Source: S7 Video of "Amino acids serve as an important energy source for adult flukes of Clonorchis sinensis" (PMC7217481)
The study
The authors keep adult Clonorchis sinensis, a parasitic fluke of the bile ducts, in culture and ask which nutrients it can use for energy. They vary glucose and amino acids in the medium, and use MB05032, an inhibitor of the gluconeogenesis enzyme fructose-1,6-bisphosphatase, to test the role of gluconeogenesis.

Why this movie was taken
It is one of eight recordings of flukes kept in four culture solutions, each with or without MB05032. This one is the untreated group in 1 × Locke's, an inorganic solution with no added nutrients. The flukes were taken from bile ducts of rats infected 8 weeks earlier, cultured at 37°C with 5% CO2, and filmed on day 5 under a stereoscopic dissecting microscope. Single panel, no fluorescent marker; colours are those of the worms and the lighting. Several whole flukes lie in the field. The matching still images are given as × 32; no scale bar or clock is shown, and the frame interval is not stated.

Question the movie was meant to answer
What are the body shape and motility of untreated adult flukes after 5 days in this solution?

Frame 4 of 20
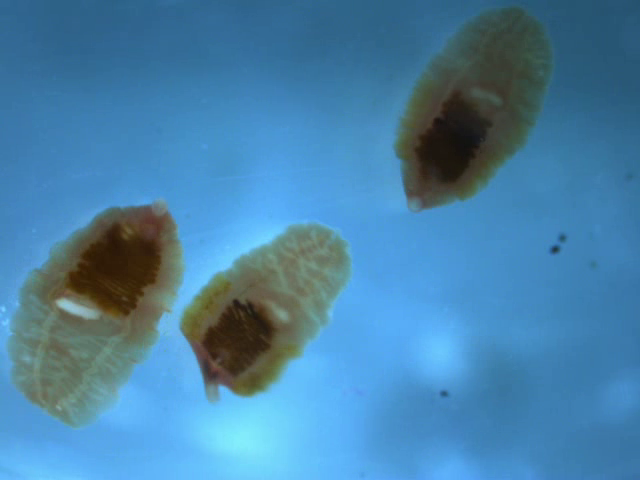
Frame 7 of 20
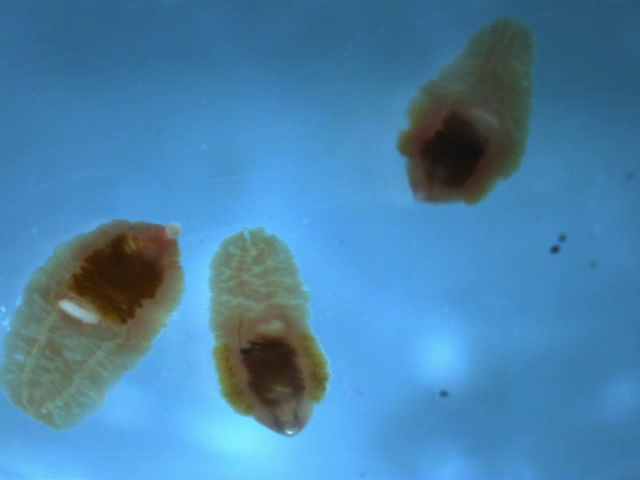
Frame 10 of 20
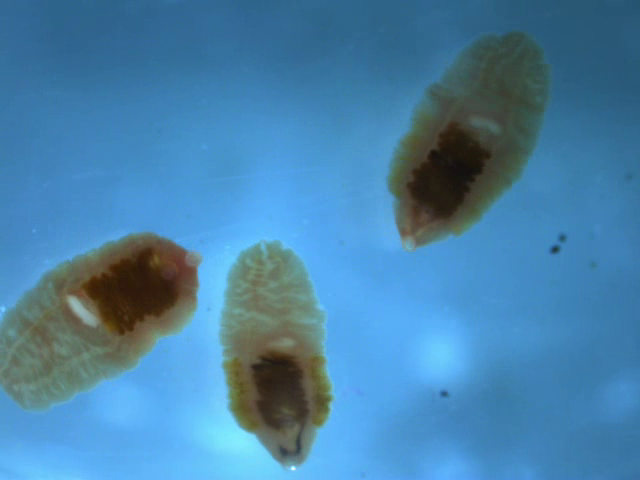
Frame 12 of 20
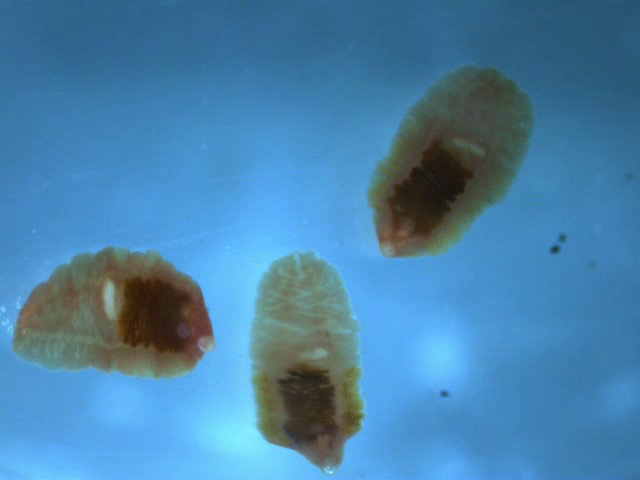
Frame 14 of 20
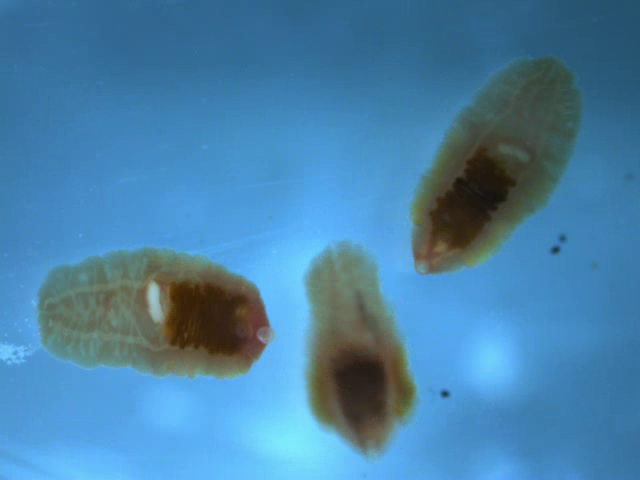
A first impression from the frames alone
Compact dark gut contents shuttle between the two blind caeca, including a step with little body-shape change. Seen: a fine dark line beside the back of the uterus (frames 3, 5-8) becomes a thick, sharp-edged streak in one side of the hind body with dark material also in the forebody (9). Material then sits at the fork (10), as a thick streak on the opposite side (11), as two faint lines (13), on one side (14), and mostly near the fork again (15-18). Between frames 12 and 13 it redistributes while body length and width hardly change. Established: Clonorchis caeca are unbranched and blind-ended. Inference: caecal muscle moves boluses back and forth through the fork, partly independently of the body wall, so gut mixing continues on day 5 without supplied nutrients. No source in the background describes this. Caveats: the frame interval is unknown, and body tilt changes in several steps.

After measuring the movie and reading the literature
Dark gut contents change sides in one fluke
In one liver fluke kept five days without nutrients, dark gut material was seen once in one blind gut branch, then near the mouth, then in the other branch, without the worm turning over; that it crossed at the fork is likely but not proven, and what moved it is unknown.

What moved the material could not be tested: these movies have no clock, no marker, no relaxed worms and no day-0 recording. What follows rests on one event in one of three worms in S7, with strong signals in two of 20 frames.

A fluke's gut is an inverted U: a mouth and two blind branches, the caeca. The middle worm of S7 carries grey-black material that marks its gut; the other worms examined show none.

I outlined and straightened this worm in all frames and measured dark lines on each side of the hind body against the midline. Frame 9 has a strong streak on the left (optical density 0.47; right 0.05). In frame 10 both sides are empty (0.03) while dark material near the mouth doubles (44 to 87). In frame 11 a streak of similar length lies on the right (0.45; left 0.04) and the fork is nearly clear (20). The midline never exceeds 0.05. A second filter finds long streaks only in frames 9 and 11.

The first reader's main worry was that the worm rolled. It did not: the white receptacle stays on one side of the midline in 20 of 20 frames, and focus is equal in frames 9-11. The changes in frames 3-8 and 13-18 are faint, and frame 14 is blurred.

So gut contents moved. That they crossed the fork is an inference, about 0.65 likely. Three measurements limit it. The fork is as dark in frames 1, 3, 18 and 19, with no streak. Total density is not conserved (132, 87, 125). Over all frames fork and streak densities are hardly related (r = -0.16). Contents may instead have slid under the uterus on one side and emerged on the other.

From frame 9 to 10 outlines overlap by 0.95, so no lasting change of shape is needed; but a squeeze and recovery between frames would leave no trace, and the worm lengthened and bent by frame 11. Gut muscle and body-wall squeezing both remain possible. No link to starvation can be drawn: it was seen in none of five other movies opened, where no caecal material is visible to compare.

The source paper describes only whole-body activity; Fig 8D shows these worms with unlabelled dark material by the mouth. In schistosomes, anterior gut activity moving dark contents is already described (PMC4133383), and intestinal muscle with serotonin receptors in a relative's larvae (PMC8394519). What remains new is a single Clonorchis example of an expected behaviour, of modest interest until a timed recording with a marker is made.

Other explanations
1. The worm rolled: about 0.02. Against: receptacle offset and dark uterine corner keep their sides.
2. Focus or tilt hides and reveals fixed contents: 0.05 for frames 9-11 (focus 2.7, 2.5, 2.5; OD 0.47 to 0.03). It may well explain the faint changes in 3-8 and 13-18; frame 14 is blurred.
3. Excretory bladder, uterus or eggs: 0.03. Against: paired lateral lanes reaching the mouth, grey-black not brown; bladder median and posterior (established).
4. Left and right contents shift separately between the hind body and the stretch under the uterus, with no crossing: 0.3. For: lanes pass beside or under the uterus; fork is also dark in frames 1, 3, 18 and 19, so dark material at the fork does not by itself mean transfer. Against: the fork darkens in 10 and clears in 11 in step with the streaks.
5. Body-wall contraction passively drives the contents: not excluded and the likeliest single contributor. For: mobile body, lengthening and bending at 10-11. Against being all of it: outline nearly unchanged at 9-10, subject to the unknown interval.
6. Regurgitated and new dark material swallowed: under 0.05; no dark cloud noticed at the mouth.

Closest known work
Nearest, opened: PMC4133383, review of schistosome feeding and regurgitation. Same: blind trematode gut, dark contents watched in living adults in vitro, oesophageal peristalsis, and 'intense motor activity in the anterior gut' moving a dark line of vomitus forward. Differs: blood fluke, regurgitation out of the mouth; no left-to-right exchange in the passages read. What is left as new: one example in adult Clonorchis of contents changing caecum.
PMC8394519 (opened), Opisthorchis felineus metacercariae. Same: close relative, intestinal longitudinal muscle with 5-HT7 staining, proposed serotonin control of digestive muscle. Differs: fixed larvae, no movement of contents.
PMC9492717 (opened), C. elegans. Same: reciprocating gut flow aiding uptake. Differs: nematode with a through gut.
PMC3723592 and PMC4269844 (not opened; found): schistosome feeding movies, oesophagus by abstract.
No paper on Clonorchis caecal transport surfaced in 10 title/abstract searches; paywalled physiology and textbooks are not covered.

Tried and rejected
A first left/right measurement used the brightest spot as receptacle landmark; it picked the worm edge in many frames and labelled the frame-11 streak as left. Replaced by fixed windows and a white top-hat landmark. General reciprocal exchange between head and caeca is rejected: r = -0.16 over 20 frames, and head density is high in frames 1, 3, 18 and 19 without streaks. Conservation of total density is not shown (132, 87, 125). Automatic hits in S5 were vitellaria. The 12-13 step was dropped as the main low-shape-change example: its signal is faint.

